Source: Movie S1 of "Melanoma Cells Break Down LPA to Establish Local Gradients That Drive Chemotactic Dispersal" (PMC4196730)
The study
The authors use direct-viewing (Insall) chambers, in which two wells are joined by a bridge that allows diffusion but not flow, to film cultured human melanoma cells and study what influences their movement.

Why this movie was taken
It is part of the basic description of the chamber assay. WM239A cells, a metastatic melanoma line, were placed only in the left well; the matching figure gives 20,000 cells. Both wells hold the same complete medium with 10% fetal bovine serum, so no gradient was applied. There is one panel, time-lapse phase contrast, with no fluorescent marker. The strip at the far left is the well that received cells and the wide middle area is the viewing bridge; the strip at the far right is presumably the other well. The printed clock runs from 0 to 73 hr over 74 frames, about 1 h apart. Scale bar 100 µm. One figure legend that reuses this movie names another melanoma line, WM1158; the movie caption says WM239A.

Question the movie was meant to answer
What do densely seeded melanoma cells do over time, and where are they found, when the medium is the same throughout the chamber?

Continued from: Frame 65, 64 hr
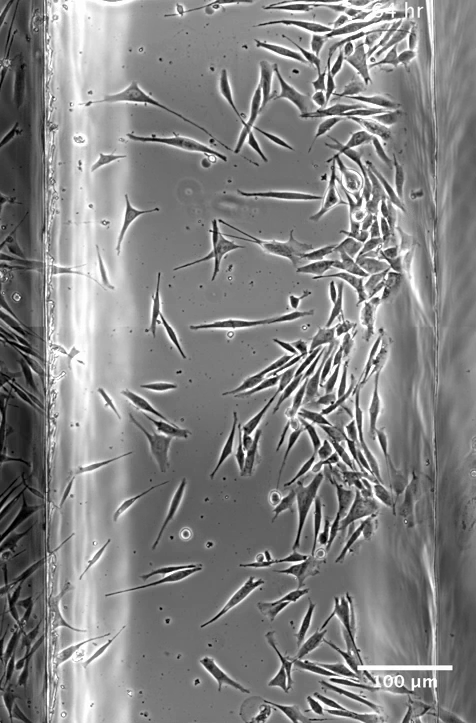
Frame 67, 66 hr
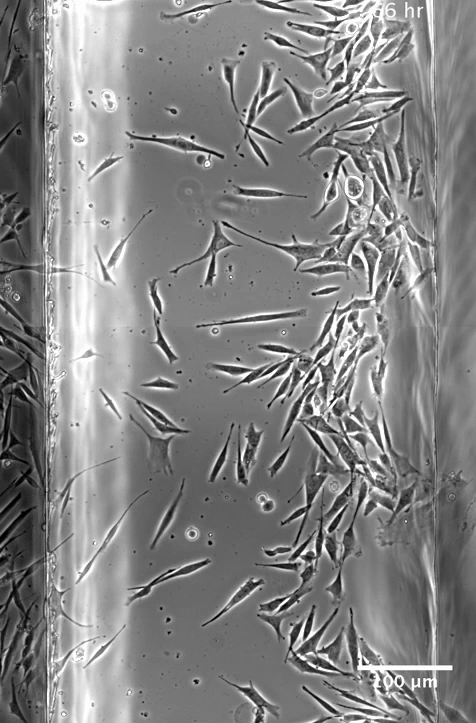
The melanoma wave is moving again at its long-stalled bulge and now reaches the bridge's far edge there as well as at its lower margin. Small cells packed together at 64 hr lengthened and fanned apart, carrying the bulge outward by roughly 20-25 µm and leaving openings among them. Supply of undepleted attractant from the far well could draw them on, but repulsion between crowded daughters would also disperse them, so earlier divisions may contribute more to advance than I suggested.

At the lower flank, spread cells have also come close to the edge. A ragged body just beyond it is not one of them crossing: at 65 hr it lay deeper in the far well, and it shifted about 25 µm toward the bridge within the hour. It may be a cell or debris already in that well, where a few such bodies have been visible since about 45 hr. The front immediately below fell back somewhat, while spindles partly closed the cleft under the bulge.

Far behind, the reversed straggler had lost its long tail and become a bright doublet by 65 hr, probably dividing. Rear cells therefore remain able to proliferate; most others barely moved, so depletion of a directional cue need not mean starvation.

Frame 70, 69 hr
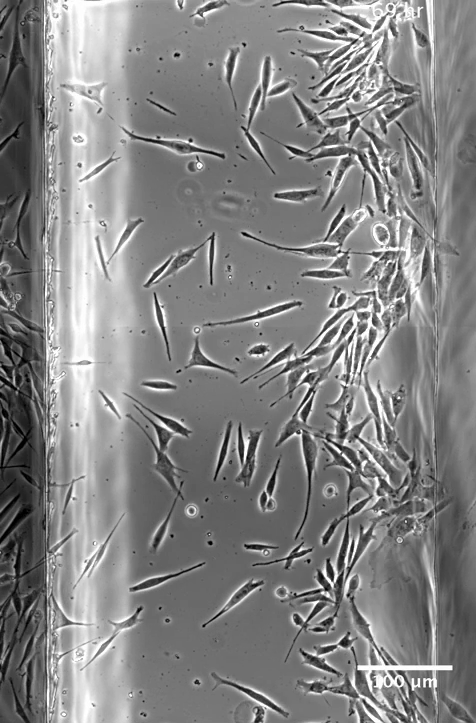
The melanoma wave is spilling over more of the bridge's far edge while its rear sheds cells. From the bulge, a thin cell extended about 15 µm past the edge by 67 hr and about 25 µm by 69 hr, where it broadened into a lamella while its rear still stretched back into the band. At the lower flank, a spindle also spans the edge at 69 hr; because the ragged body from the far well had met the edge there by 67 hr, which way this cell is going is uncertain. Undepleted attractant from the far well could draw the bulge cells across, but persistence would look the same. The cells between these sites gained about 20 µm; much of the upper front barely moved.

Behind the bulge, one spindle detached by 67 hr, drifted about 30 µm back toward the source and became three-armed by 69 hr. That fits weak guidance in a depleted rear. A second detached by 68 hr and contracted into a compact, spiky body, possibly entering mitosis. Beside the source, a bright doublet had respread by 67 hr, probably after division, so growth continues far behind the wave.

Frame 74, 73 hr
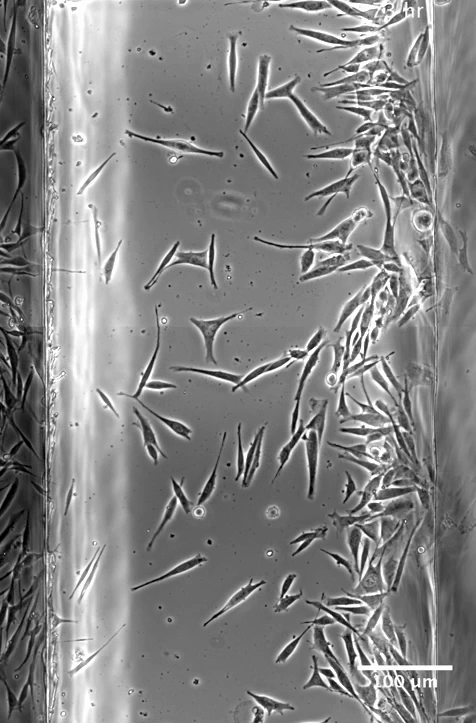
The melanoma wave has crossed the bridge and is packing against its far edge, leaving mostly sparse cells behind. Over 4 hours, elongated cells largely closed the clefts below the bulge and in the lower group, while the band's inner side cleared. At the bulge, the thin process seen at 69 hr has been followed by cell bodies beyond the edge. Undepleted medium in the far well could sustain this pull, while the drop into that well may slow crossing.

The compact spiky cell behind the bulge was probably not mitotic: it respread by 71 hr as apparently one cell and crawled about 40 µm outward to join a chain. Nearby, the three-armed cell touched a spindle, then withdrew that arm and elongated away, suggesting local contact inhibition.

Overall, sustained outward travel with a depleted rear favours a self-made gradient over random spread or crowding, but unlabelled images cannot identify the attractant.

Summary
WM239A melanoma cells crawl by extending actin-driven lamellae, adhering and retracting long tails, and behave as a loose stream rather than a sheet. They were confined to the source well at 0 hr, when they were barely spread. The first cell crossed at about 3 hr, a few more by 5-6 hr and many from 7 hr. By 20 hr they formed a dense front, and by 30-40 hr a band separated from the source by sparsely occupied bridge. The typical front advanced about 10 µm/h from 13 to 20 hr, 6-8 µm/h to 43 hr and about 3 µm/h afterwards, unevenly along its length. Rounding, doublets and respreading from 37 hr indicate probable divisions within the wave. The lowest part of the view led: it touched the far edge by 58 hr and extended past it by 60-62 hr, followed by the bulge at 66-67 hr. By 73 hr most bridge cells were packed there, some beyond it. The best-fitting mechanism is a self-made gradient: crowded cells deplete a serum attractant, so cells at the front sense more ahead than behind. Other work identifies lysophosphatidic acid (LPA), which these cells break down, with the deeper wells as reservoirs (PMC5665449). Contact repulsion may contribute locally.

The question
The densely seeded cells leave the well, cross the bridge as an outward-moving band and accumulate at its far edge, although the medium started uniform. The movie answers clearly what they do and where they are: empty bridge at 0 hr, band at 40 hr with few cells behind, band further out at 51 and 60 hr, far-edge crowding at 73 hr. It answers why only partly. A density peak that moves from about 55 to 320 µm past the source edge between 20 and 73 hr argues against simple random spread or crowd pressure. However, no attractant was measured, no lower density is shown, and the bridge edge may itself retain cells. Other evidence supports the depletion reading: in a companion movie of the same assay few cells leave the well when LPA receptors are blocked, and model fitting to such melanoma data favours a self-generated gradient, with crowding slowing movement (PMC5095226).

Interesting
1. A leader ran outward to the bridge's far edge by 33-35 hr, turned back there, crawled along the front and was absorbed by 51 hr. The edge itself may have turned it; a weak gradient around a single cell or chance turning are also possible. Confidence: low, from one case that met an obstacle. Test: track many cells and relate outward bias to distance from the front, from the edge and seeding density.

2. At 73 hr the source well is still crowded, yet few cells occupy the nearby bridge, and the occupied bridge area hardly rises after about 45 hr. Depleted medium may leave later cells without direction, as seen behind self-generated waves in Dictyostelium (PMC4794234); the well edge could also impede them. Confidence: moderate for the pattern, low for the cause. Test: replace medium in both wells mid-run and see whether a second wave starts.

3. Cells probably divided inside the wave and behind it, as at 65 hr, so the lost cue may not be what limits growth. Crowded daughters fanned out as the bulge advanced at 66 hr, so division may aid advance. Confidence: moderate for division, low for its role. Test: label nuclei, block division and measure front speed.

